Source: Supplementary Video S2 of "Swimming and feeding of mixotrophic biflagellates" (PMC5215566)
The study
The authors film two species of mixotrophic haptophytes, single-celled marine algae with two flagella and a haptonema (a thin appendage at the cell front). They measure and model the water flow around the cells, and ask how flagellar arrangement and beating relate to swimming, exposure to flow-sensing predators and prey capture.

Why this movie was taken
It introduces one of the two species, Prymnesium parvum, as a single freely swimming wild-type cell in culture medium, without treatment. It is one panel of transmitted-light microscopy (inverted microscope, 100x DIC objective, in some cases with an extra 2x lens), with no fluorescent marker. Typical cells of this species are about 7.2 µm long and 5.4 µm wide, with flagella about 10 µm and a haptonema about 3.4 µm long. Playback is slowed 50 times; the methods give 500 frames per second for this species, so frames are probably 2 ms apart (27 frames). No clock or scale bar is seen in the first and last frames.

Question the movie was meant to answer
How are the flagella arranged, how do they move, and what does the cell body do meanwhile?

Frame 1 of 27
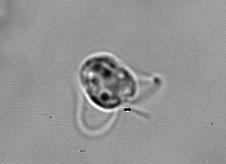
This is a single *Prymnesium parvum*, a photosynthetic alga that also eats prey and drives itself with two flagella set near its front end. In eukaryotic flagella generally, dynein motors slide microtubule doublets past each other, and the axoneme turns that sliding into travelling bends. At this size viscosity dominates, so the cell has essentially no coasting, and thrust and body motion must follow the beat from moment to moment. The haptonema is microtubule-based but does not beat like a flagellum. The movie asks how these appendages are arranged and how the body responds to them.

Here the appendages emerge near the notch in the body outline, which marks the probable anterior. The short, straight process pointing away from the notch is probably the haptonema, as its length fits about 3.4 µm. One flagellum arches out and back along the flank in a wide, smooth loop. The other appears on the opposite side, bending sharply back toward the body, with a dark spot where it probably runs along the optical axis. Both are therefore caught strongly bent, one on each side of the cell. The dense internal bodies could be plastids and storage vesicles, but are unlabelled. One frame cannot show beat direction, synchrony or swimming.

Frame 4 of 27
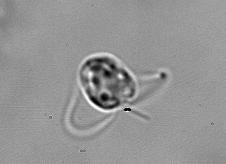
The two flagella are carrying their bends outward from the notch at the same time, over about 6 ms. On one side the loop along the flank shifts away from its base. On the other, the sharp turn and its dark spot move away from the body, and both basal stretches become longer and straighter. Bends therefore travel from base toward tip, probably because dynein activity switches progressively along each axoneme. The spot riding with the turn supports the idea that this flagellum curves out of the focal plane there.

The bends move steadily from frame to frame, about 1 µm in total if the body is of typical length. Their simultaneous, roughly mirrored motion suggests synchrony, but a full beat is needed to confirm it. Forces along the cell axis largely cancel, as the body gains no measurable ground, but the turning forces do not. The body rotates by about 2°, moving its notched end toward the flank-side flagellum, and the haptonema pivots the same way by about 4–5°. The haptonema stays straight throughout, so it is probably being carried and perhaps pushed by flow rather than beating.

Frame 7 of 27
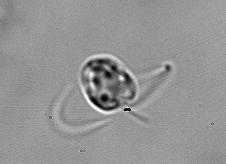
Both flagella now swing their straightened basal stretches rearward along the body while their bends keep travelling outward, so the near-mirror beat holds over another 6 ms. The flank loop widens and its far arm comes clear of the body, while the opposite turn, with its spot, advances about 1 µm at a fairly even pace. That turn's returning arm does not visibly shorten, so part of it was probably hidden or out of focus before.

The rearward sweep would push water toward the posterior, as in a power stroke, and the body now advances toward its notched end by about 0.15 µm. With inertia negligible, that small advance fits thrust generated on both sides with sideways forces largely cancelling, although one short phase cannot give net swimming.

The body also turns by another 2° or so, its notched end continuing away from the spotted flagellum. The haptonema, straight and without a wave, tilts by about as much in the same direction, so most of its tilt here comes from the whole cell rotating rather than from active movement or bending in the flow. The two flagella are therefore not exactly balanced, with the spotted side probably exerting slightly more torque.

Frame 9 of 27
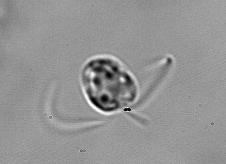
Both flagella are continuing the rearward sweep, still as near-mirror images, and their bends are now well out toward the tips. On the spotted side the sharp turn moves about 0.7 µm in 4 ms, at a similar rate in each frame. Its basal stretch swings about 6° closer to the flank, and its returning arm now looks shorter, as expected when a travelling bend leaves less flagellum beyond it, though loss of focus could also hide the arm's end. The flank loop opens farther from the body and its basal part straightens and rotates rearward, so dynein-driven bending has probably moved distally in both axonemes.

With long, straighter stretches sweeping sideways through the water, drag should push the cell toward its notched end. The body does advance by about 0.1 µm, continuing at about its recent pace of 25 µm/s, which fits steady thrust from the sweep.

The body is still turning slightly, its notched end moving away from the spotted flagellum by 1–2°. The haptonema turns with it by a similar small angle. It stays straight and carries no wave but becomes broader and fainter, so it is probably also tipping slightly out of focus, with the cell or in the flagellar flow.

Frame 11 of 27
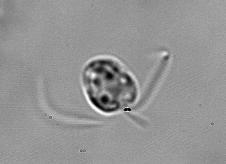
The two flagella are still sweeping rearward together, but their shapes now differ, so the beat is coordinated in timing without being an exact mirror image. On the spotted side, the straight stretch lengthens slightly in the first 2 ms and then stops lengthening. It rotates toward the flank by about 10°, faster than in the previous 4 ms, and carries the turn rearward and inward. The returning arm shrinks to a short stub beyond the spot. The bend is therefore probably near the tip, although an arm tilting out of the focal plane would look much the same.

On the other side, the flagellum opens its curve and pushes its far arm nearly 1 µm farther from the body, while its basal stretch swings rearward by about 15° and flattens.

The body advances another 0.1 µm or so toward its notched end, in the same direction and at the same pace as before, which strengthens the reading of a power stroke. Its turning has nearly stopped, so the two sides' torques are now closer to balance. The haptonema moves with the body, straight and without a wave.

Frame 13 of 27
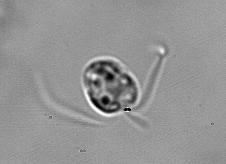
Both flagella are still in the rearward sweep, and rotation near their bases, rather than bend travel, now accounts for much of the motion. The flagellum on the flank side swings its proximal stretch back by roughly 13° in 4 ms and unrolls from a hook into a shallow arc, as its old bend relaxes or passes toward the tip. The opposite one rotates by about 9°, so both keep nearly the pace of the last interval, while its straight shaft stops lengthening. Its returning arm has almost vanished, and the spot at the turn reverses from dark to bright over these frames. The turn is therefore probably shifting through the focal plane as the bend nears the tip, so the shortening arm could partly be a tip tilting out of focus.

The body advances another 0.1 µm or so toward its notched end without measurably turning. Repeated small steps in one direction fit drag-based thrust from a continuing power stroke, with the two torques now roughly balanced despite unequal sweeps.

The haptonema is carried along, straight and waveless. The shaft on the spotted side curves slightly near its base, possibly an early sign of the next bend.

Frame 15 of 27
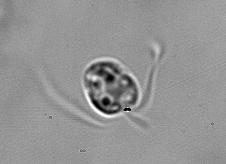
Both flagella are still sweeping rearward, but they are now closer to the flanks and probably near the end of the power stroke. Over 4 ms the flank-side flagellum swings about 13° toward the body and the spotted one about 8°, so neither has slowed much and the difference between them persists. The flank-side flagellum, which had spread outward earlier in the sweep, now brings its outer part in by about 0.5 µm.

Each flagellum also curves more tightly just beyond the notch, concave toward the body, which strengthens the earlier hint of a new bend. Dynein activity is probably starting a fresh bend at both bases nearly together; it has yet to travel, and hinge-like bending from the sweep could look the same. On the spotted side, the sharp tip turn opens and its spot, now bright, fades, as if the old bend were running off the end or the tip tilting.

The body gains another 0.1 µm or slightly more toward its notched end, so thrust continues this late in the sweep. The haptonema stays straight.

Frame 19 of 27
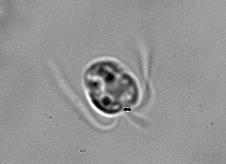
Both flagella are now passing from the rearward power stroke into what is probably the recovery stroke, and their timing stays matched over 8 ms. Beside the notch, each one deepens its curve steadily into a distinct bend. The flank-side flagellum forms a U just ahead of the body, while the spotted one's basal curve becomes more distinct, mostly because the shaft beyond it closes inward; the curve itself moves out by no more than about 0.2 µm. This supports the earlier reading of new basal bends, probably formed as dynein activity switches sides on the axoneme.

Beyond these bends, the shafts remain fairly straight and keep closing on the flanks, their far ends moving about 1.5 µm. The spotted flagellum's old tip turn is gone, and its end fades into a broad, defocused streak, so that bend has probably run off or tilted away.

The body's advance ends about 2 ms into this interval and turns into a very slight backward drift, about 0.05 µm or less but steady from frame to frame. With no coasting, this fits thrust from the closing shafts being outweighed by basal stretches pushing outward and forward. The haptonema stays straight.

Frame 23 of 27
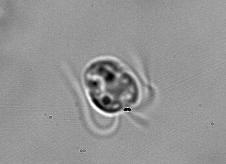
Both flagella are continuing the recovery phase with matched timing: each pushes its new bend outward from the notch while drawing its outer shaft in against the body. Over 8 ms the flank-side U deepens forward by about 0.5 µm, and its far end moves inward by a little over 1 µm. The opposite bulge sharpens into a tight turn about 0.3 µm farther out, and its outer shaft rotates roughly 25–30° toward the flank, about twice the other's turn. Bends are probably growing and starting to travel as dynein activity spreads along both axonemes.

A dark spot returns at the sharp turn. This suggests that this flagellum leaves the focal plane whenever it bends tightly there, and the paired shapes are approaching those at the start, so a beat probably lasts a little over 50 ms.

The body now slips back by a little under 0.1 µm, in small steps that keep the same direction from frame to frame. The outward- and forward-moving bends would push it this way. Shafts held near the flanks should cost less drag than the earlier wide sweep, which would let the forward step outweigh recovery. The haptonema stays straight.

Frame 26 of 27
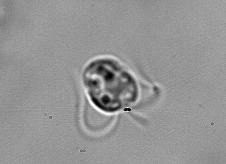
Both flagella are carrying their new bends outward, bringing the recovery phase close to the bent shapes from which the previous power stroke began. In 6 ms the spotted turn moves about 0.5 µm from the body, and its outer shaft folds another 20° or so against the flank, its end partly hidden at the body edge. The opposite U widens into a loop, its outer arm bowing away near the bend by roughly 0.6 µm while the far end draws in by over 1 µm. This supports bend propagation, probably by continued dynein switching, over passive hinging alone.

Such a near-return after about 50 ms suggests somewhat under 20 beats per second, if frames are 2 ms apart, and both flagella stayed in step throughout.

The body slips another 0.1 µm or so away from its notched end, continuing the recovery-stroke backslip. The total slip remains well below the summed advance of about 0.6 µm, so the beat gives a small net step. The haptonema stays straight, without a wave.

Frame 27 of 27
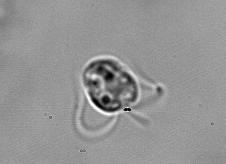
Both flagella carry their new bends farther out in the last 2 ms, still in step, as the recovery phase approaches the next power stroke. The spotted turn moves about 0.4 µm from the body and its spot sharpens, while the other flagellum's loop widens sideways by about as much with little added forward depth. Its far part stays close to the flank. The bends are therefore travelling along the axonemes, probably by dynein switching, rather than the bases simply swinging.

The body does not measurably move in this single interval. The haptonema stays straight. The black mark at the notch stays fixed, like the background specks, so it is probably not a flagellar base, and it hides the exact insertion.

Across this near-complete beat, two flagella flanking a stiff haptonema work like a breaststroke, synchronous but not exact mirror images, moving the cell about 0.4 µm haptonema-first. The body also ends turned by about 4° from where it began, having rotated away from the spotted flagellum early in the beat and only partly returned, and the haptonema keeps a similar tilt. The single focal plane leaves out-of-plane beating and rolling unresolved.

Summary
*Prymnesium parvum* swims by beating two flagella in step on either side of a stiff haptonema. Dynein motors are known to bend such flagella; here, bends form near the notch and travel tipward. At 0 ms both flagella are strongly bent. By about 16 ms the bends are far out, and the straightened basal stretches are sweeping rearward as a power stroke. The sweep continues to about 28 ms, and the body advances about 0.6 µm toward its notched end. It also turns about 6° away from the spotted flagellum in the first 18 ms. Drag dominates at this scale, so the body gains ground only while the flagella push. From about 28 to 36 ms, new bends form near both bases while the outer shafts close on the flanks, and the advance ends near 30 ms. During recovery, to 52 ms, the bends move outward again, the shafts lie near the flanks, and the body slips back about 0.2 µm. The near-repeat suggests a beat of about 54 ms (18–19 per second, assuming 2 ms frames) and a net step of roughly 0.4 µm.

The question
The movie answers this largely for one beat: arrangement, in-plane beating and the body's small steps are clear. The flagella leave the notched, leading end on opposite sides of the haptonema (frame 1), although a fixed black mark hides their insertion. They sweep rearward together (frames 7–15), form new bends together (frames 15–19), and recover together (frames 19–27), resembling a breaststroke without exact mirror symmetry (frames 11–13). The haptonema carries no wave. The body advances steadily during the sweep (frames 5–15), stops at about frame 16, then slips back slowly (frames 17–26). One beat in one focal plane cannot establish sustained speed, path, rolling or variation between cells. In the paper's particle movie of this species, another cell steps forward and back about every 12 frames, so beat rate either varies between cells or the frame interval differs here.

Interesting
First, one flagellum's sharp turn carries a dark spot that reverses to bright over frames 11–13 and returns dark in frames 23–27. This bend probably crosses focal planes, so the two beats may differ in three dimensions. I am moderately confident, since both flagella could beat out of plane at different depths. High-speed holography or multiplane imaging would test this.

Second, the cell rotates about 6° in the plane early in the beat and keeps about 4° of it in frame 27, at nearly the same beat phase. This explains roughly half of the haptonema's tilt of about 10° at mid-stroke and most of what remains at the end. The extra mid-stroke tilt, which relaxes during recovery, may be passive deflection in the flow or tipping out of focus. Confidence is good for the rotation and low for the deflection. Following the turn over many beats would show whether it accumulates into a curved path.

Third, curvature rises near both bases before the sweep clearly ends (frames 13–15), perhaps reflecting shared basal timing. Synchrony is clear for this beat, but its cause is unknown. Long recordings of phase slips, with and without imposed flow, could help separate internal from hydrodynamic coupling.

